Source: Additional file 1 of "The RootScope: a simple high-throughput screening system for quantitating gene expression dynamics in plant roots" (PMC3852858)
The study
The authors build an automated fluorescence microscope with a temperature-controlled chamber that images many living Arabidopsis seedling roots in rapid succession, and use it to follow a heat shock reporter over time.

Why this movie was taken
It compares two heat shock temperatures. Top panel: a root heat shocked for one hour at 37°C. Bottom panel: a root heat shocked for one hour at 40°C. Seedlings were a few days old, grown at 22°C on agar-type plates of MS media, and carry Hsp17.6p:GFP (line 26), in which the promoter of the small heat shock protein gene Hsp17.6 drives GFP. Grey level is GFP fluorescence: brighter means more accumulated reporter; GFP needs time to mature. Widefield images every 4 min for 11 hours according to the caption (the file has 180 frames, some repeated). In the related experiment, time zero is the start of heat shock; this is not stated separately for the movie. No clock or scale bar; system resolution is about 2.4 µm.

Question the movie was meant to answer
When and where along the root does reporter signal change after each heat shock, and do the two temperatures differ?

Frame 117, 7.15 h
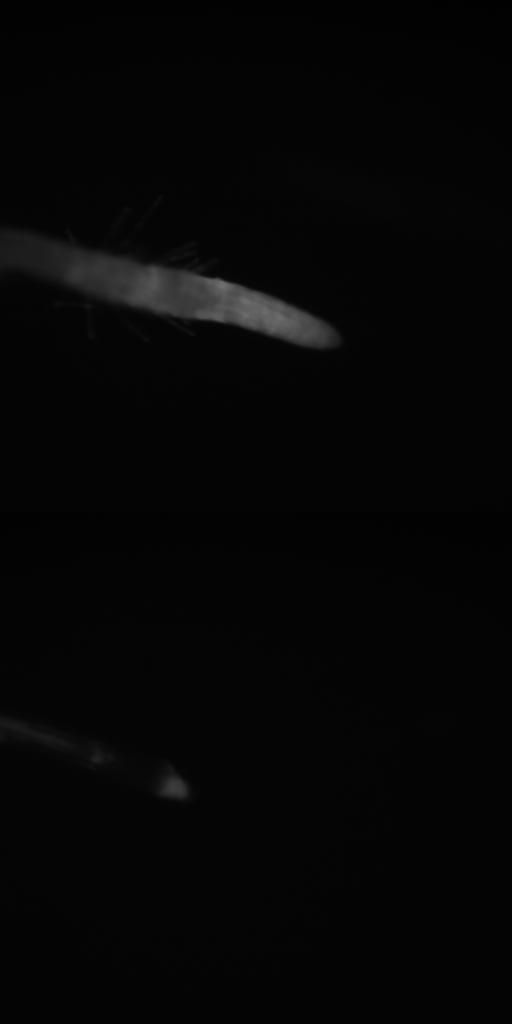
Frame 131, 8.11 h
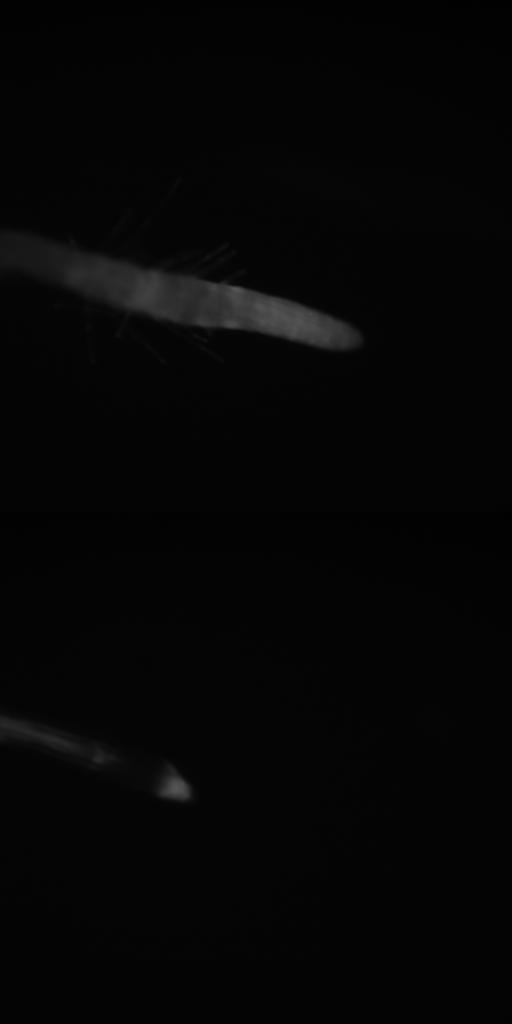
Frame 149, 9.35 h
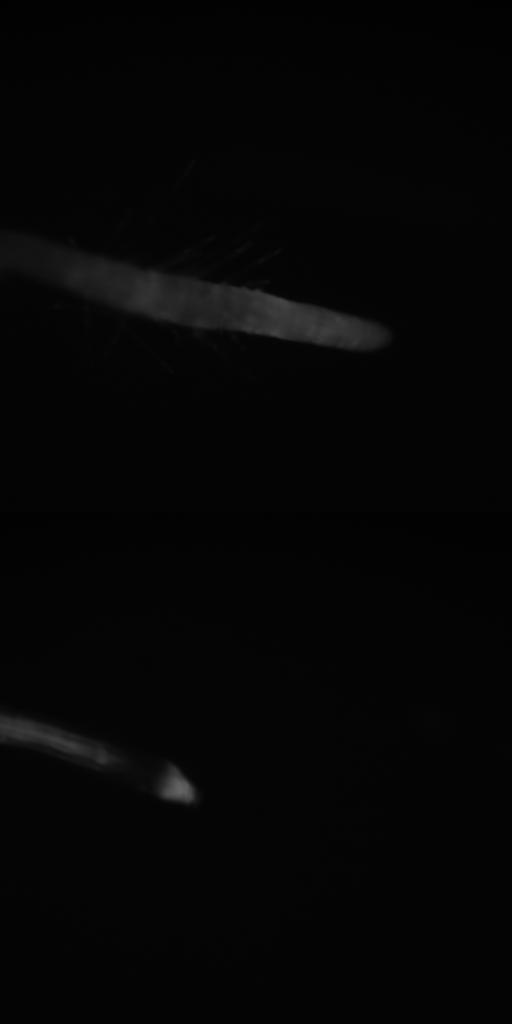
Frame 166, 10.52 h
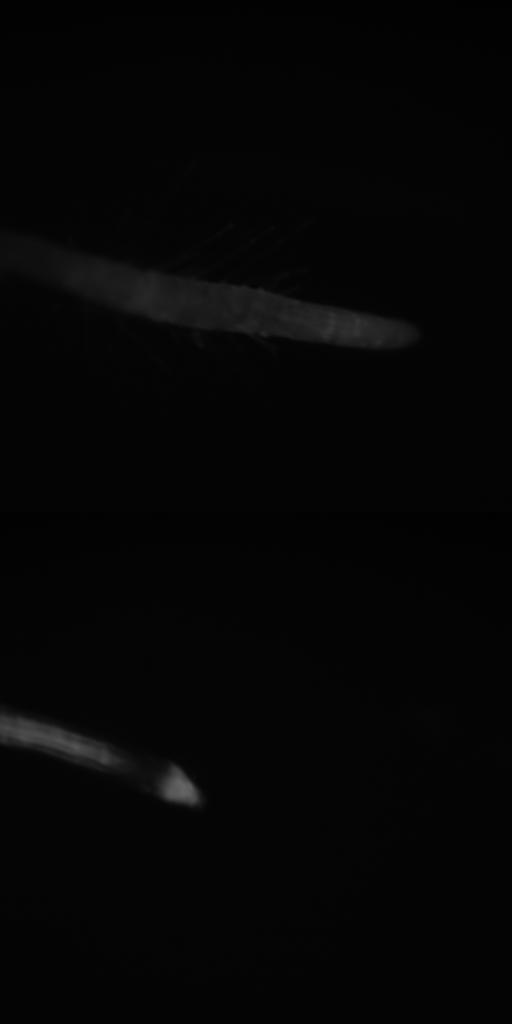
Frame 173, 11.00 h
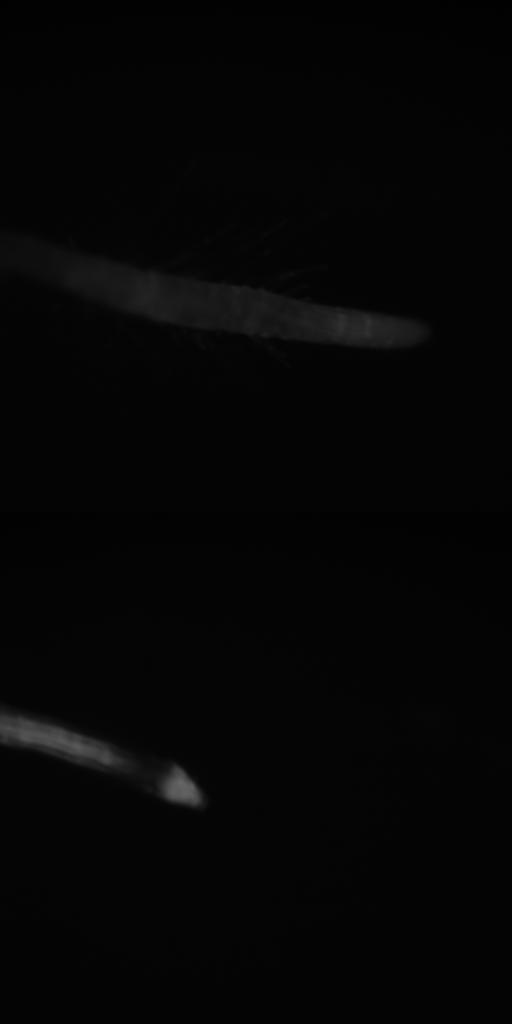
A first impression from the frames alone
A late bright front re-forms in successively younger cells during a growth slowdown. Seen: between about 8.1 and 9.1 h the band next to the meristem brightens and shifts tipward farther than the tip moves, while the rest of the root fades. The tip slows, then moves faster than before at about 9.1-9.35 h. Tissue cannot travel tipward faster than the tip, so different cells must brighten in turn. This is some eight hours after the probable end of heating, well past the whole-root maximum. Inference: either a late wave of expression or translation, or a pause in expansion that lets residual synthesis build up undiluted. The rebound in tip advance suggests stored growth capacity being released. The notes cite a second movie from the study with similar waves, so the general phenomenon may be known; its coupling to growth is the open part.

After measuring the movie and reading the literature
Known stress-reporter wave coincides with root stalls
In two movies of heat-shocked plant roots, a bright band of stress reporter swept toward the tip at all four moments when growth fell to half its usual speed or less, although one of the five sweeps came without such a stall.

What is not tested comes first: no file contains a constitutive GFP, a pH-insensitive control or a growth manipulation, so cause and direction stay open.

After one hour at 37°C the reporter fades over most of the root from about frame 85. Against that fade, a band re-brightens and runs tipward. The panel maximum rises from 84 to 100; the brightening zone moves from 121 to 90 px behind the tip in frames 131-140, faster than the tip advances. Texture on either side does not run with it, and tracked points brighten in turn. The band passes through cells. Tip speed meanwhile halves, then overshoots to about 2.5 px/frame.

Counting events in both available movies: 4 of 4 deep pauses carry a tipward front, and 4 of 5 tipward fronts lie on a deep pause. The fifth comes at nearly normal growth, soon after a shallow dip. Two other shallow dips carry none. All 7 shootward movements of brightness occur at median growth or faster. This sorting was made after a whole-record correlation had found nothing, with thresholds chosen afterwards, in probably two roots. It is a coincidence worth testing, not a law.

Why do the cells brighten? Undiluted residual synthesis alone looks too weak: width-summed light rises 32% in tracked tissue, and 14% in a fixed window, while the whole root loses light. Compression is too small. Defocus is unlikely, as summed light rises and edge steepness outlasts the light, though steepness does increase with the band. A local gain in GFP fits best, but brighter GFP molecules are not excluded. The later fading roughly fits stretching plus the general fade (my arithmetic). Storage of growth capacity is not shown. In the second movie only relative light can be measured; it rises in the band at both deep pauses.

The paper already reports these waves: epidermal, to the meristem and back, every 3.9 h in 15 roots, ahead of root-hair differentiation. Figure 7 plots them and even shows the root margin levelling off at two sweeps. Figures 3-6 show averages or hourly images and no growth rate. My ten searches covered open titles and abstracts only and found no paper tying the wave to pauses.

So the wave is known. What remains is modest: in these two movies its tipward arm matches growth pauses and its return arm matches resumed growth, so the published oscillation may be partly kinematic. A constitutive GFP in the same roots would decide it.

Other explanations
(1) Steady synthesis with dilution paused, alone (15%). For: coincidence with pauses. Against: pre-front strain at the band is roughly 0.01-0.03/frame, brightening 0.05-0.07/frame, and summed light rises. (2) Brighter GFP per molecule, e.g. cytosolic pH or redox (17%). For: speed. Against: relative to the flanks the tracked gain is +52%, with only 14% lost afterwards; flank tracking is imperfect. In the conservative boundary and fixed-window versions the light falls well below its starting value later, because bright tissue leaves the window or because signal is lost, so this rival is not excluded. (3) Axial compression (5%): a few percent at most; tracked gap lengthens from 46 to 55 px. (4) Focus, tilt, optics or wetting (8%). For: the root straightens then, and edge steepness at the band rises 0.17 -> 0.24. Against: steepness stays at 0.23 at frame 150 when the light has gone; width-summed light rises; same sweep in the second movie. (5) Growth-independent oscillator (5% as a separate cause, and it may underlie the best explanation): the authors' reading. The front without a deep pause favours it; 4 of 4 deep pauses argue against independence. Four events cannot decide.

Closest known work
Nearest: PMC3852858, the source (opened). Same reporter, same waves, same period (the main-movie fronts are about 55 frames, 3.8 h, apart). Left as new: only that 4 of 4 deep growth pauses in its two movies carry the tipward sweep and 7 of 7 shootward movements occur at median growth or faster. PMC9161171 (root clock review, opened by keyword): heat shock reduces DR5 oscillation amplitude near the tip; different reporter, no such pause-linked front in the passages read. PMC9012957 (opened by keyword): same reporter in hsfa1d; no wave in the passages found. Abstracts only: PMC11085590 and PMC10671601 (elongation-zone kinematics, no heat reporter); PMC10282773 (about 3 h ultradian rhythm after leaf excision).

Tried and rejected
Splices and saturation in the window: none. Whole-record correlation of growth and front strength: nothing (rho 0.01, 0.08), probably because bright tissue carried shootward also scores as brightening; separating events by direction was done afterwards, with thresholds chosen after seeing the data, so it is exploratory. Lagged correlation of a fixed 100-120 px band disagreed between movies. An apparent strong contraction at the front weakened with finer texture and is judged mostly edge bias. Absolute light in Additional file 2 cannot be measured: contrast is stretched frame by frame, and up to 5% of band pixels are clipped before the first front.

